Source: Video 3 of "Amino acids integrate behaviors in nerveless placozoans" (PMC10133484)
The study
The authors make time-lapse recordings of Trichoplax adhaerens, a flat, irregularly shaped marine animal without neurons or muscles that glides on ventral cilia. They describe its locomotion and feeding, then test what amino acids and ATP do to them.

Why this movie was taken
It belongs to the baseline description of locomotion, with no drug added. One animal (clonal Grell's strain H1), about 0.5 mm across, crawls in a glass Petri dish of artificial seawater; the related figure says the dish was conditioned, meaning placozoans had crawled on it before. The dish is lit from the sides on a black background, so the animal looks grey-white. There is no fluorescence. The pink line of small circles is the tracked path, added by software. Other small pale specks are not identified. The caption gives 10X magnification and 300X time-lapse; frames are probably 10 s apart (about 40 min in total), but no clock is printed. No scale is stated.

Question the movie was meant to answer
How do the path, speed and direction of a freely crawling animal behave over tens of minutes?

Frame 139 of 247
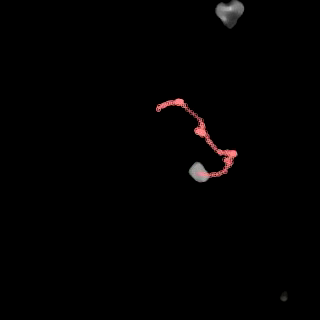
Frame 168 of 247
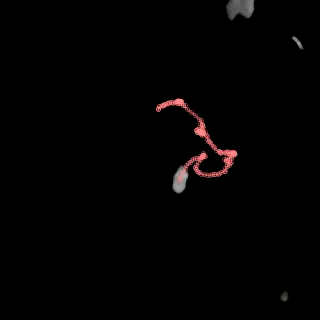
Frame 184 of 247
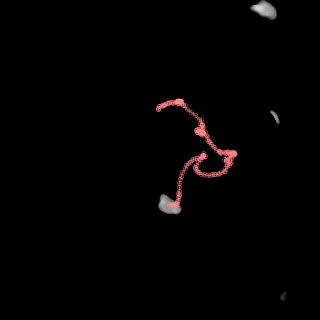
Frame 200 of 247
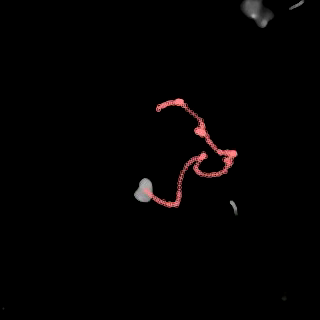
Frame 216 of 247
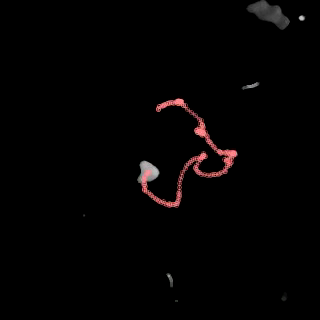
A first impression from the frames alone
The plate's long axis swings across the current heading before the animal turns onto it. Seen in frames: the plate often lies across the track it has just made, and the next stretch of path runs along that axis. It lies crosswise at frame 128 and then travels that way by 135. It lies crosswise at 142 and is displaced along that axis by 149, at 156 before the reversed run by 163-168, and at 191-205 before the path bends along the axis by 212-216. The notes describe lobes near turns and broadside travel, but not this order as a general rule. Inference: ciliary fields may realign and stretch the tissue before net thrust changes, so shape would be an early readout of the collective decision. The axis gives a line, not which end will lead, so the choice of end could be a separate step. Alternative: the tracked centroid lags lobe growth and creates part of the order.

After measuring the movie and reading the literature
Body axis does not generally foretell turns
In one crawling placozoan the long axis of the body tended to line up with the next stretch of path about 10-30 seconds early, but only 24 of 53 other untreated tracks from the same paper leaned that way, so this body shape is not shown to be a general early sign of a turn.

A placozoan has no fixed front, so each turn is a new choice of direction. The first reader proposed that the choice shows early: the flat body first lies across its path, then travels along that axis. The general form of this claim failed its test: only 24 of 53 other untreated tracks lean to axis-first (mean skew -0.021, p = 0.23).

In the movie itself the observation partly holds. With the animal outlined in all 247 frames, its axis agrees best with the heading one to three frames later, about 10-30 s, and no time-shifted axis does as well. The pink trail does not cause this (25 painted controls). Nor does mere retraction of the tail: in 51 lead frames the front advanced a median 7.1 px, and stood still in only 4. But the lead is absent over frames 1-82 and strong over 121-220, the stretch the reader picked. Of ten turns, three show a clear lead (182, 201, 221), two are simultaneous, one has the axis late (149) and four are unclear. Block p is 0.03-0.04, in one animal.

The other movies disagree among themselves. Video 4's first half leans to a lead in 8 of 10 tracks, p = 0.037 with one window but 0.19 with another. Its second half leans the opposite way (4 of 15 lead, p = 0.022), as does Video 12 control (3 of 12, p = 0.042). Video 1 is 5 of 10 and Video 5 control 4 of 6. Over the shortest lags the axis on average follows the heading slightly (p = 0.02). None of these is corrected for multiple tests. The method can see a lead: it sees this animal's even at half frame rate. The main animal is an upper-tail case, matched by 3 of 53.

Seen: stretch and travel are coupled, most closely near zero delay on average. Untested: why. No cilia are visible, so the reader's idea that ciliary fields realign before thrust is open, as is how the leading end is chosen. A lead in some animals or states remains possible, but aspect and relative speed did not predict it.

The source paper plots this track and notes sharp turns at slow periods (Fig 2). No axis-heading analysis appears in the passages read or in Figs 1, 2, 3 and 8. The nearest known work, PMC10089153, models this animal as an elastic sheet whose propulsion aligns with elastic force. What is left as new is a lag in one animal that does not generalise.

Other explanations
(1) Axis leads heading as a general rule (first reader): 24 of 53 tracks, mean -0.021, p = 0.23. Probability 0.05.
(2) A lead only in some animals or states. For: main movie; Video 4 first half 8 of 10 (p = 0.037, not with the other window); opposite sign in Video 4 second half (4 of 15, p = 0.022) and Video 12 control (3 of 12, p = 0.042), uncorrected. Against: no correlation of skew with aspect (rho -0.18, p 0.20) or with speed in body lengths per kept frame (rho -0.03, p 0.82); weak with track length (rho 0.26, p 0.06). Sampling and image quality differ between movies. Probability 0.17.
(3) Pink-trail artefact. Painting a scaled trail on 25 tracks without overlay changed skew from -0.024 to -0.018 (SD of change 0.014). Probability 0.01.
(4) Centroid shift by retraction of one end after symmetric stretching (close to the reader's own alternative). Tested: the front advanced by 1 px or less in only 4 of 51 lead frames, so it cannot be the main cause here. The rear does move slightly more than the front, so a small contribution remains. Probability 0.02, included as a partial cause.
(5) Sideways spreading when the animal slows, so a roughly 90 degree turn meets a crosswise axis. Fits frames 184-205; not separated from (2).

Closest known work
PMC10089153 (nearest; opened in passages): measures polarised, rotating and disordered tissue motion in T. adhaerens, links characteristic shape changes to weaker consensus in larger animals, and models an elastic sheet whose self-propulsion aligns with elastic force. Same: mechanics couples shape and direction. Differs: no body-axis versus heading lag in the passages read. What is left as new is only the measured lag: present in one animal, absent on average in 53 tracks.
PMC10133484 (source; opened in passages): same track, slow periods at sharp turns; no axis.
PMC2581918 (opened in passages): cross-correlates cell shape and migration direction in Dictyostelium, with new pseudopodia sometimes perpendicular to the long axis. Same kind of analysis, different organism and scale.
PMC4558020, PMC6737977, PMC10646312, PMC7877599: search openings only.

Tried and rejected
Duplicate frames: none. Overlay bias: rejected. Coarse sampling as the reason Video 4 fails: the main movie at half rate keeps a skew of 0.32-0.39 (speed-weighted), so an equal lead would have shown at Video 4's interval; Video 5's interval (probably about 40 s) and Video 12's (probably 20 s) are less certain. One-end retraction: rejected as main cause. Aspect and speed as predictors: none. Mg2+ half of Video 5: axis-heading agreement is near zero (C 0.04 at lag 0), so it cannot test order. Failed or repeated runs: a plot in a check, the multi-movie script in a check, a syntax error in a check. A corrected statement: my first version said no movie showed a significant lead, but Video 4 first half does with one of two windows. Limits: small bodies (50-200 px) give noisy axes; Videos 1 and 12 contain overlays and Video 12 text; segmentation was checked by eye only in the main movie and four Video 4 tracks; no test for multiple comparisons was applied; which end will lead was not tested.

